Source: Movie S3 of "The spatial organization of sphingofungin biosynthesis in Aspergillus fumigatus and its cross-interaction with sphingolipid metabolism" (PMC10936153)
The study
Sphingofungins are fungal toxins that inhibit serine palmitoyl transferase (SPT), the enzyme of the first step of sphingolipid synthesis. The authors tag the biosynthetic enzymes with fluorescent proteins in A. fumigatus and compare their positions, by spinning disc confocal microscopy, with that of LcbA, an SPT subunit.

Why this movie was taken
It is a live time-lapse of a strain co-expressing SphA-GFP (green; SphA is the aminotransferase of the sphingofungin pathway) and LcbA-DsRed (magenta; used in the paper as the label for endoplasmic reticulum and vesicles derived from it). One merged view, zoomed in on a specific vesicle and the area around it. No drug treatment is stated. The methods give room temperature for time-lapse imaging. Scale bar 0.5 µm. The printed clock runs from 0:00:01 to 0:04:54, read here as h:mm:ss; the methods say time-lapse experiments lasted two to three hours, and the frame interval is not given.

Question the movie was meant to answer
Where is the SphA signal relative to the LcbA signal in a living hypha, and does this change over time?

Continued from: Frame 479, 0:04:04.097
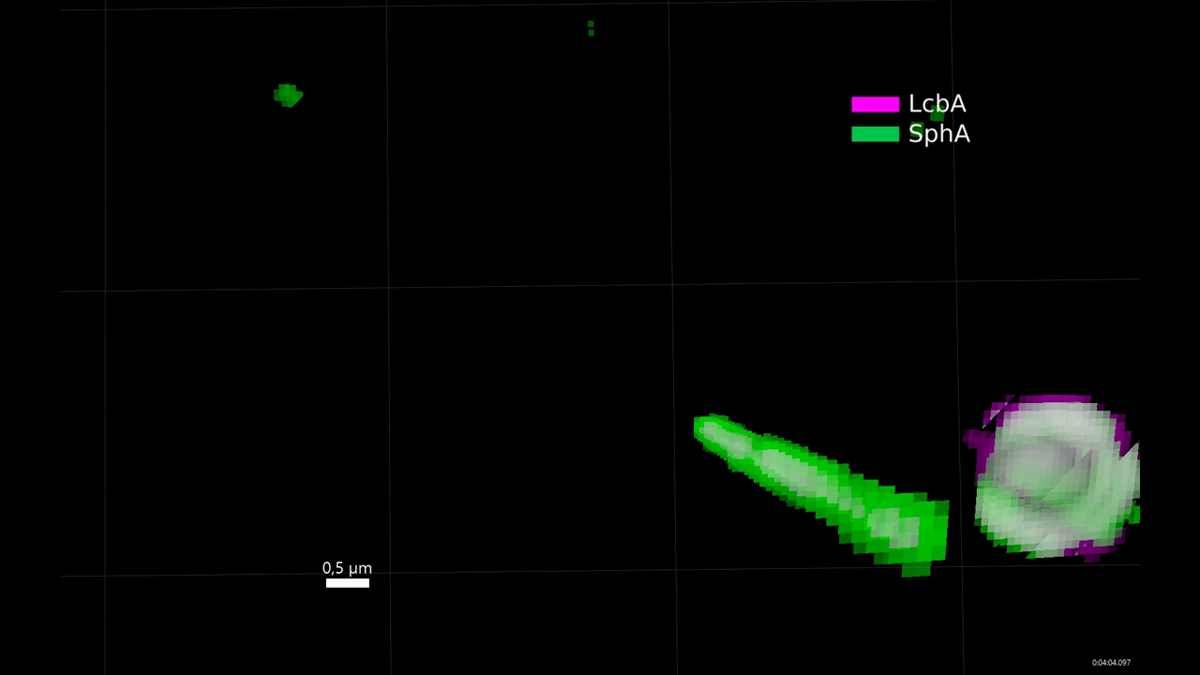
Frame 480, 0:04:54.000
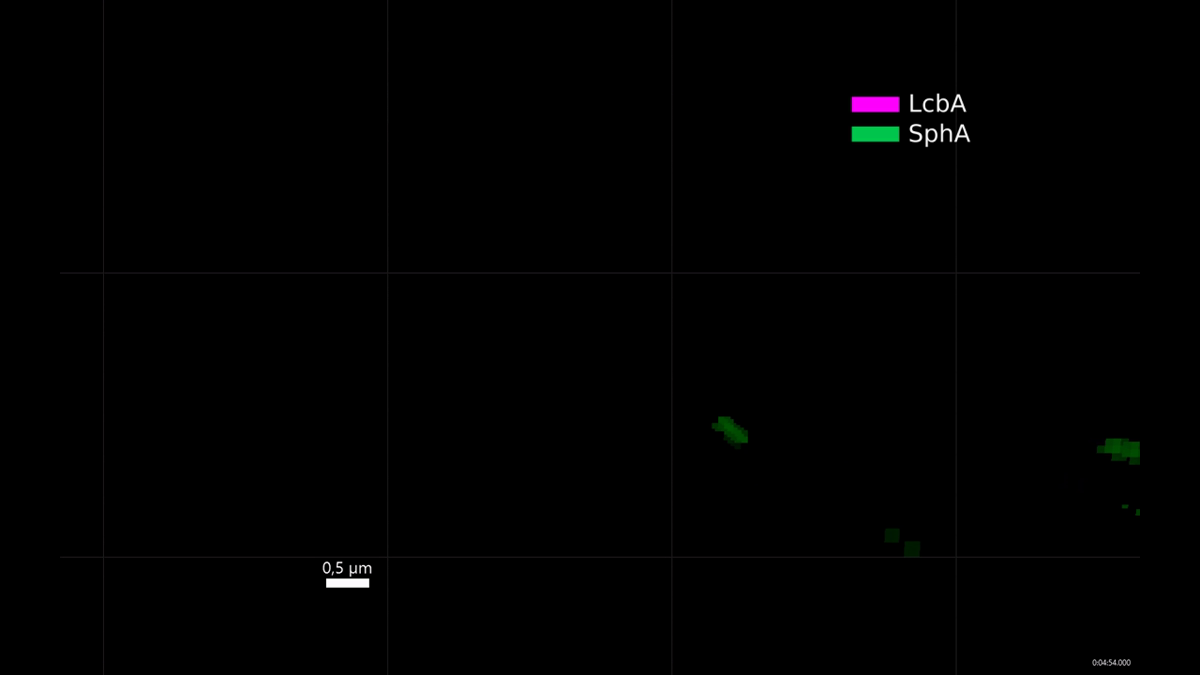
The last view cannot show whether SphA and LcbA finally part, because both signals nearly vanish together across a 50-image gap. The fixed strand leaves only a faint remnant near one tip and two specks along it. The LcbA-lined compartment is gone, with weak SphA-channel signal at the edge of view near where it lay. It was already cut by that edge, so drift or another sudden displacement could have carried it out, but exit cannot explain the strand's fading. The view has returned to its untilted opening position, so the display was probably reset to its dimmer opening settings after the fluorophores had bleached; enzyme loss or membrane breakdown is not supported.

The interpretable part of the movie still shows SphA sharing most of one LcbA-positive compartment through more than 240 images, with shifting local mismatch. The separate strand is probably fixed background and should not be counted as a second SphA location. Co-residence within optical resolution does not show that the enzymes bind each other, or how SPT tolerates the toxin.

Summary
SPT starts sphingolipid synthesis at the ER, and sphingofungins block it. SphA, which helps make this toxin, is found here on the same LcbA-bearing compartment, about 1.7 µm across. SphA is there from its first display (0:01), and the two proteins share most of the rim until about 4:04. The overlap is uneven: a left sector keeps SphA with little LcbA for long stretches, and an inner patch varies between LcbA-rich and mixed.

The compartment glides about 0.035 µm per image and jumps twice, by 1.1 µm near 1:13 and 1.4 µm near 2:41, carrying both proteins. Other LcbA patches share the glide, so the hypha or sample is probably drifting. The jumps resemble whole-hypha jumps in the study's other movies. A smaller neighbour with faint LcbA is lost from view by about 1:00. A fixed strand in the SphA channel is probably background running through the stack, and the compartment's meeting with it (1:48 to 2:41) is an overlap in projection. By 4:54 nearly all signal is gone, probably because the display was reset and the fluorophores had bleached.

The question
Partly answered. SphA lies on the LcbA-positive compartment, and this association lasts through more than 240 images; 0:53, 1:48 and 2:41 show it well. Overlap is incomplete: SphA occupies the LcbA-poor sector, and separate LcbA patches at the edge of view show no SphA. Local proportions shift, but no lasting sorting or recruitment is established. Display brightness rises during the movie, the view is tilted between about 1:23 and 2:08, and focus and bleaching also interfere. The opening frame (0:01) displays only LcbA, and 4:54 is uninterpretable, so neither shows arrival or departure. One compartment at optical resolution cannot establish how general this is, whether the enzymes bind, or whether SphA is in the membrane or lumen.

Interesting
1. *Motion and time.* The glide and jumps look like transport but are better explained by sample drift and displacement; confidence is moderate to high for the glide and moderate for the jumps. Each clock second brings one image, and two to three hours of recording would put images roughly 24–37 s apart, so no speed can be read. Test by registering the full field to the hyphal wall at the known frame interval before tracking vesicles.

2. *Uneven membrane and inner patch.* The persistent LcbA-poor, SphA-bearing sector could be a membrane domain, and the inner patch a fold or internal vesicle. Confidence is low, since tilt and perspective could produce both. Test with z-stacks viewed slice by slice, swapped fluorophores, photobleaching recovery and correlative electron microscopy.

3. *A strand that is probably not an organelle.* It points at the centre of view, tapers toward it, ignores the drift and later appears in the LcbA channel too. Spots fixed to the camera occur in both channels of the study's other movies. Confidence that it is background is moderate to high. Test with raw slices, a dark or empty-field recording, and an untagged strain.

